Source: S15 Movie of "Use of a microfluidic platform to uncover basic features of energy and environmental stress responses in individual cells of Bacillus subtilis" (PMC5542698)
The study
The authors grow B. subtilis in narrow microfluidic side channels under constant medium flow, add a stressor, and follow single-cell lineages for many generations to study activation of the general stress sigma factor σB. Environmental stress is sensed by stressosomes containing RsbR proteins, of which there are four stressosome-forming paralogs.

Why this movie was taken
It shows a strain (MTC1761) whose only such paralog is RsbRA (rsbRB, rsbRC, rsbRD and the blue-light sensor ytvA deleted; cells are immotile), exposed to 1% ethanol, the lowest of the ethanol doses used. Greyscale GFP-channel images show the PrsbV-mNeonGreen reporter, brighter when σB is more active. Four vertical channels are shown side by side; mother cells are at the bottom, the feeding/waste channel is toward the top. One frame every 10 min; printed clock in hours:minutes, 00:00 to 25:40. Cells first grow without stressor; the "+1% ethanol" label appears when ethanol is introduced and it stays in the medium. No scale bar.

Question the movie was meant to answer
Does reporter brightness in these cells change after 1% ethanol is added and, if so, when, how much, for how long, and how similarly among cells?

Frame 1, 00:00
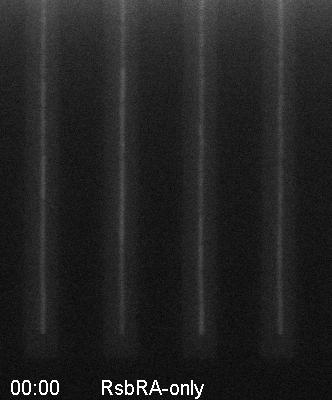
Each narrow channel holds a file of *B. subtilis* descended from the mother cell at its closed end. Growth and division push daughters toward the feeding channel, where flow carries them off, so the mother's lineage can be followed for generations in steady medium.

From other work, in unstressed cells the anti-sigma factor RsbW holds σB inactive, RsbV is phosphorylated and cannot bind RsbW, and stressosomes of RsbR proteins and RsbS sequester the kinase RsbT. Stress lets RsbT phosphorylate these partners and escape to activate the phosphatase RsbU; dephosphorylated RsbV then captures RsbW and frees σB. Because σB drives its own operon from PrsbV, mNeonGreen reports that activity, with a lag for synthesis and maturation and a slow decline as growth dilutes the protein. Here RsbRA alone must sense a mild, lasting ethanol dose.

No ethanol is present yet, and σB appears to be at or near its basal level: all four files are continuously dim down to the mother cells, with only slight differences along their length and no strongly bright cell. Some of this faint signal may be autofluorescence, and the haze near the feeding channel is background rather than higher σB activity. Single cell boundaries are not resolved, and one frame cannot show growth.

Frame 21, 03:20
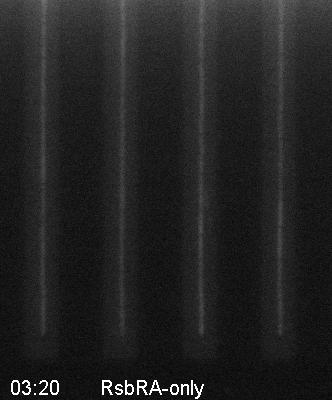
ΣB stays near its basal level over most of each file through 3 h 20 min of unstressed growth, but single lineages briefly switch it on. The clearest pulse is in the third file: the mother and her nearest daughters brighten at 02:10 and by 02:20 reach nearly twice the level of the rest of the file. Their block ends in a sharp edge that moves outward, doubling its distance from the closed end in about 26 min, and blends into its neighbours by about 03:00. That is what a short burst of σB activity should give, with growth diluting the mNeonGreen once synthesis falls.

Weaker pulses appear elsewhere. The first file's mother end is mildly brighter from about 00:50 to 01:40, and stretches nearing the feeding channel at 01:10 and 01:40 are separate lineages, each expelled within about 10 min. These rises are not shared by all files, so they look like chance release of a little RsbT rather than a signal in the medium; RsbRA-only stressosomes seem to restrain RsbT well but not perfectly.

A gap opens midway along the third file at 03:10 and closes by 03:20; a cell or two probably lysed and the neighbours grew in. The unraised baseline argues that flow and repeated imaging are not themselves activating σB.

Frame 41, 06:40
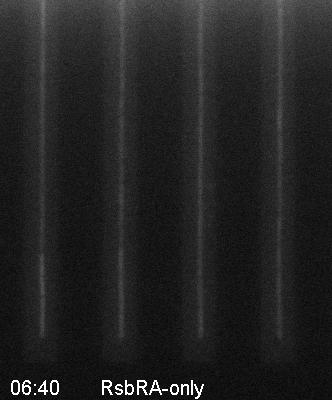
The cells still grow without ethanol and σB stays close to basal overall, while small pulses continue in single lineages. In the third file a slightly brighter patch at 04:30 lies about twice as far from the mother by 05:00. In the second file a stretch at 05:20 moves outward and lengthens in every frame, reaching the outer half by 05:50 and leaving by about 06:10; the brighter stretch seen at 06:10 started nearer the mother and is a different lineage. Growth carries these cells outward, and dilution together with expulsion removes their mNeonGreen from the file.

By 06:20 the cells at the closed end of the first file, mother included, are modestly brighter than those beyond a fairly sharp edge, and by 06:40 that edge lies nearly twice as far out; the second file shows a weaker version. An edge that moves with growth fits a boundary between sister lineages rather than a difference in focus, perhaps after a chance release of a little RsbT in the mother's lineage. It implies doubling in about 24 min, a useful figure for growth without stress. The other two files show no matching rise, which argues against a shared stress signal.

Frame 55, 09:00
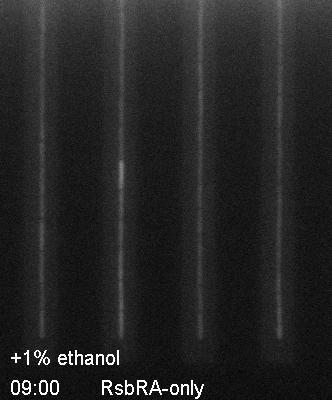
The cells have only just met ethanol at 09:00, and nothing yet can be credited to it, because the brightening now visible began before the label. One cell or short lineage midway along the second file already stands out at 08:50; it is brighter still at 09:00 and probably descends from the faint patch nearer the mother at 08:40. Growth carries it outward, but its rising brightness needs new mNeonGreen, so σB was active in it before ethanol was announced. All four files, most clearly the second, also become somewhat brighter from 08:50. The septa sharpen at the same moment, so better focus probably explains part of this, and a disturbance when the medium was changed is possible.

Pulses run throughout the unstressed period. The second file's mother lineage brightens from 07:00, and by 08:00 the edge of its block has moved from close to the closed end to halfway along the file; it then fades, as expected when synthesis falls and growth shares out the reporter. The first file's mother lineage of 06:40 has largely faded by 07:00, and the third file carries a bright cell near the feeding channel at 08:40. RsbRA-only stressosomes thus seem to hold RsbT tightly but not perfectly.

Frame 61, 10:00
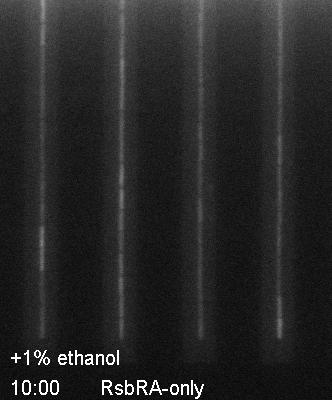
About an hour after the label, σB activity rises in all four files together, though unevenly. Between 09:50 and 10:00 the second file brightens by about half, the first by a quarter, and the fourth and third by little more than a tenth. On this shared rise sit stronger individual lineages: the fourth file's mother end, after a faint lead at 09:40–09:50, two stretches of the first file and patches of the second. Septa also sharpen at 10:00, so focus exaggerates the step, but light summed across each file rises as well.

The likely cause is that ethanol releases some RsbT from RsbRA stressosomes, so that RsbV is dephosphorylated and σB freed. The same strain given 2% or 4% ethanol in the companion movies brightens at the same clock time, far more strongly and in every file, which makes coinciding chance pulses unlikely. In other work RsbRA-only cells respond synchronously, peaking about 30 min after stress begins [PMC9765535], so part of the hour's delay is probably travel of the new medium to the cells.

The bright second-file lineage of 09:00 moved outward, lengthening and dimming, and reached the feeding channel by 09:20. The slight brightening of 09:00 faded by 09:40, so it was separate from this later rise.

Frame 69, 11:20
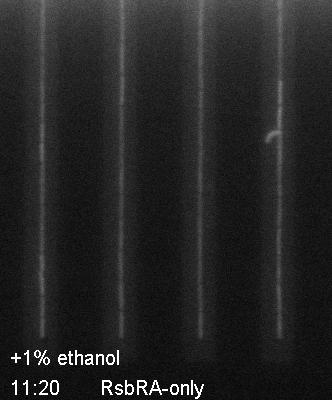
The ethanol response peaks at 10:10–10:20 and then starts to subside although ethanol remains. At the peak all four files are above their unstressed level: the second by a little over twofold, the first and fourth by about 60–70%, and even the third by about 40%. The second falls by more than a third by 11:20, but no file regains its earlier level; the first and fourth stay high because particular lineages remain bright. A shared, transient rise fits RsbT being released and then largely recaptured by RsbRA stressosomes, with cells differing in how strongly they respond.

The bright first-file lineage lengthens by more than a third by 10:10 with little dimming, so mNeonGreen synthesis still kept up with growth; it then dims steadily to 10:30 as it moves outward. That file's mother end brightens separately from 10:40, and its descendants are the brighter stretches near 11:10.

In the fourth file the bright mother-end lineage is pushed outward, leaving dimmer cells behind. One of its cells bulges sideways by 10:40 and curls out of the file, perhaps squeezed into a shallow side space by growth pressure. Its distance from the closed end nearly triples by 11:20, implying doubling in roughly 26 min, so these cells still grow briskly in ethanol.

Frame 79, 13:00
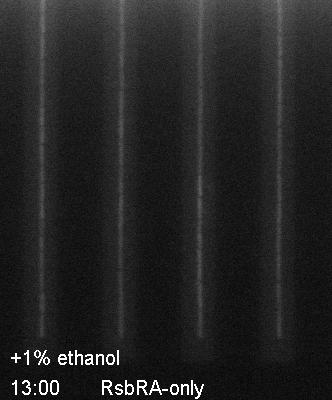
The shared ethanol response has subsided by about 12:20, but not fully: the files settle roughly 30% above their unstressed level. On this level σB activity shows as separate pulses. A cell or short lineage in the second file brightens at 11:40, moves outward and lengthens by 11:50, and is fading by 12:10. A different lineage there stands out at 12:30–12:40, while the mother-end cells of the third file, the weakest responder at 10:10, brighten by 12:30 and the fourth file stays dim.

By 13:00 the third file's bright block has a little more than doubled in length and dimmed, though it remains above its outer neighbours. This fits a brief release of RsbT in the mother's lineage, with mNeonGreen then shared among descendants. The growth implies doubling in about 25 min, so 1% ethanol has slowed these cells little so far. The curled cell is gone by 11:40, probably carried out by growth.

Similar pulses occurred before ethanol, though few stood so far above their file. The residual rise need not mean continued stressosome signalling: in a companion movie, cells lacking RsbU, which stressosome signalling requires, also become brighter in 2% ethanol, without a sharp peak at 10:10.

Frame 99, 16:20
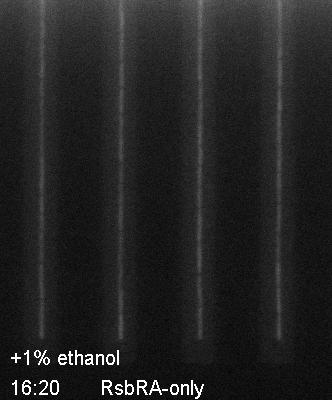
ΣB activity still comes as isolated pulses, over a level that stays above the unstressed one in every file after more than seven hours of ethanol. In the third file a cell about a quarter of the way along is sharply bright at 13:40; its lineage lies midway along the file by 14:10, longer and still bright, and then fades outward. The second file's mother-end cells light up at 14:20 and stand out behind a sharp edge at 14:40. By 15:10 that block is about twice as long and dimmer, as expected if a brief release of RsbT ended and growth shared the mNeonGreen among descendants. By 16:20 only modest differences remain, mainly toward the mother ends of the second and fourth files.

The third file loses the cells at its closed end at 14:40, leaving a gap about one-seventh of the file's length. The outer edge of its brighter stretch stays put from 14:30 to 14:50, and the surviving cells keep about the lengths that normal growth predicts, so the file did not slide outward. The innermost cells, the mother included, have disappeared, most probably by lysis. The survivors then grow and are pushed inward, filling the gap by 15:00, so a new cell becomes the mother there.

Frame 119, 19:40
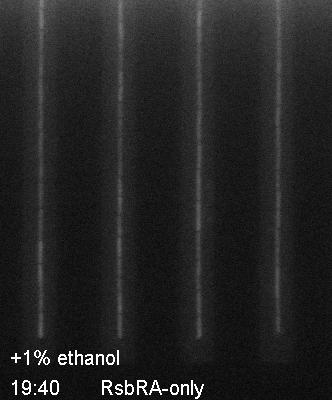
ΣB still fires in separate cells or short lineages after ten hours of ethanol, while the signal of the dimmer cells creeps up too, to around 40% above its unstressed level by 19:30. The first file's mother end is mildly raised at 17:30, and one lineage there is sharply bright from 18:20 and about a quarter of the way along at 18:30. In the second file bright stretches appear from 18:40, and by 19:10 there are three, separated by dimmer cells. Cells so close together meet nearly the same ethanol, so the contrast probably reflects chance differences in how much RsbT escapes the stressosomes.

By 19:40 these stretches have left or faded, as expected if activation is brief and growth dilutes and expels mNeonGreen. In the first file, a brighter stretch near the mother at 19:10 lies roughly twice as far out at 19:40 yet has dimmed little, so some reporter synthesis probably continued.

Tracked along the files, growth now implies doubling in about 27 min, against about 23 min before ethanol. Slower growth dilutes mNeonGreen less, so part of the rising baseline needs no extra σB activity; slightly sharper focus may add a little.

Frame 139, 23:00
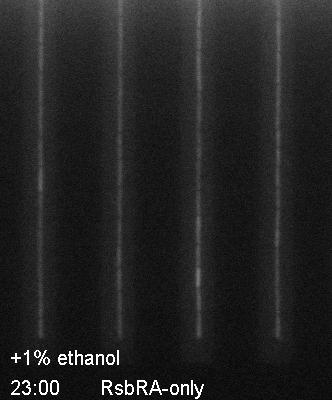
After about 14 hours in ethanol, σB still switches on in scattered cells, while most of each file stays at its raised baseline, some 40% above the unstressed level. At 23:00 the third file, fairly even at 22:30, has a short, sharply bright cell or pair of cells near its mother end, first distinct at 22:50, and a weaker stretch farther out, with dimmer cells between. The first file has one modest stretch midway. These close relatives share nearly the same medium, so the mosaic fits chance release of RsbT, and a rise within 30 min needs new mNeonGreen synthesis.

Earlier, the second file is raised along most of its length around 20:00–20:20, with several bright stretches, while the others are not. Its mother-end cells then brighten again by 20:40–20:50. By 21:20 their block is a little over twice as long and dimmer, and by 22:30 it has merged with its surroundings: a brief pulse, then dilution. A separate bright stretch there at 21:20 is gone by 21:50, as that growth would carry it out.

Doubling now takes close to 29 min, about a quarter longer than before ethanol. The cells thus keep dividing but grow modestly slower, and reduced dilution probably holds up part of the baseline.

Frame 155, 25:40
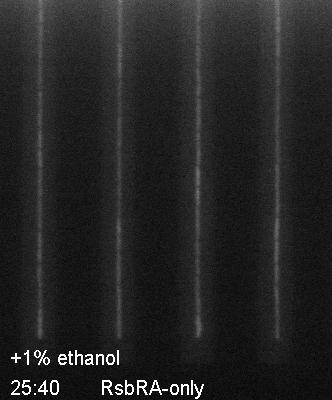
ΣB ends the movie still switching on briefly in individual lineages, over a baseline that remains some 40% above the unstressed level after more than 16 hours of ethanol. The third file's bright lineage of 23:00 lies about twice as far from the closed end by 23:30 and more than three times as far by 23:50, lengthening and unevenly dimming, and cannot be distinguished by 24:20. This implies doubling in about 30 min, slower than the roughly 23 min before ethanol but fast enough to dilute and expel mNeonGreen once synthesis falls.

At 25:10 the cell or two at the closed end of the fourth file have vanished, leaving a gap that is filled by 25:20. The surviving cells did not slide outward: their inner end lies where it did before, and their lengths fit ordinary growth. The end cells therefore probably lysed, and growth of the remaining cells pushed them back into the space, so a brighter stretch there hardly moves outward until 25:40.

In the third file a lineage bright from 25:20 moves toward midway along by 25:40, and the mother end has been raised since about 24:30. RsbRA stressosomes thus gave a shared, transient response peaking at 10:10–10:20, followed by scattered pulses. The lasting rise may owe as much to slower dilution as to σB, since cells lacking RsbU also brighten in 2% ethanol in a companion movie.

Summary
In these *B. subtilis* files, RsbRA-only stressosomes keep σB mostly off by holding RsbT. When RsbT escapes, RsbU is activated, dephosphorylated RsbV captures RsbW, and freed σB drives PrsbV-mNeonGreen; this pathway is known from other work, and only the reporter is visible here. Before ethanol (label at 09:00), the files stay dim with small pulses in single lineages, such as the mother lineages of the third file at 02:10–02:50, the first at 06:20–06:50 and the second at 07:10–08:10. About an hour after the label all four files brighten together, peak at 10:10–10:20, and subside by about 12:20 to a level still above the starting one. From then to 25:40 scattered lineages brighten separately (for example 13:40, 14:20, 18:40–19:10, 22:50), then lengthen, dim and move outward as growth dilutes and expels mNeonGreen. Doubling time lengthens from about 23 min to about 29 min, and end cells are lost from the third file at 14:40 and the fourth at 25:10.

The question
Yes, reporter brightness changes, but modestly. It steps up between 09:50 and 10:10 and peaks at about 1.7 times the unstressed mean: a little over 2-fold in the second file, 1.6–1.7 in the first and fourth, about 1.4 in the third. Timing is therefore shared while size is uneven, and single lineages stand well above their neighbours. The rise falls over the next two hours to about 1.3 times the unstressed level, then creeps up to about 1.4–1.5 times by 18:00–25:40. The same strain in 2% and 4% ethanol brightens at the same clock time and far more strongly, which supports a true response; in other work RsbRA-only cells respond synchronously and transiently [PMC9765535]. The bright second-file lineage of 09:00 was already lit at 08:50, before the label, so it does not count. Focus sharpens at 08:50 and 10:00 and exaggerates those steps. The lasting rise is not clearly σB signalling through stressosomes: cells lacking RsbU rise about as much in 2% ethanol, without the sharp peak. An untreated RsbRA-only control is missing.

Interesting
1. σB pulses occur in single lineages before ethanol, so RsbRA alone may restrain RsbT imperfectly. After 12:30, stretches 40% above their own file are about 1.5 times as common per frame, and the brightest are several times commoner. I am moderately sure that pulsing increases; the same lineage is counted repeatedly, slower growth keeps it in view longer, and focus is slightly sharper. Test: count pulses per generation in segmented, tracked cells of RsbRA-only and rsbT-deleted strains, with and without ethanol.

2. The late baseline rises while growth slows by about a fifth. Slower dilution alone would lift a stable reporter by roughly a quarter, which could be more than half of the rise. Companion movies show greater slowing at higher ethanol doses, so ethanol is a likely cause, though slow drift over the day is not excluded. Test: calculate promoter activity corrected for growth, with a constitutive second reporter and an untreated file.

3. The closed end empties at 14:40 in the third file and 25:10 in the fourth, and refills within about 10–20 min. The surviving cells keep their expected lengths and do not shift outward, so the innermost cells probably lysed. If so, the mother's lineage record restarts there. I am fairly sure the cells were lost, less sure how. Test: phase contrast and a death dye at shorter intervals, with and without ethanol.

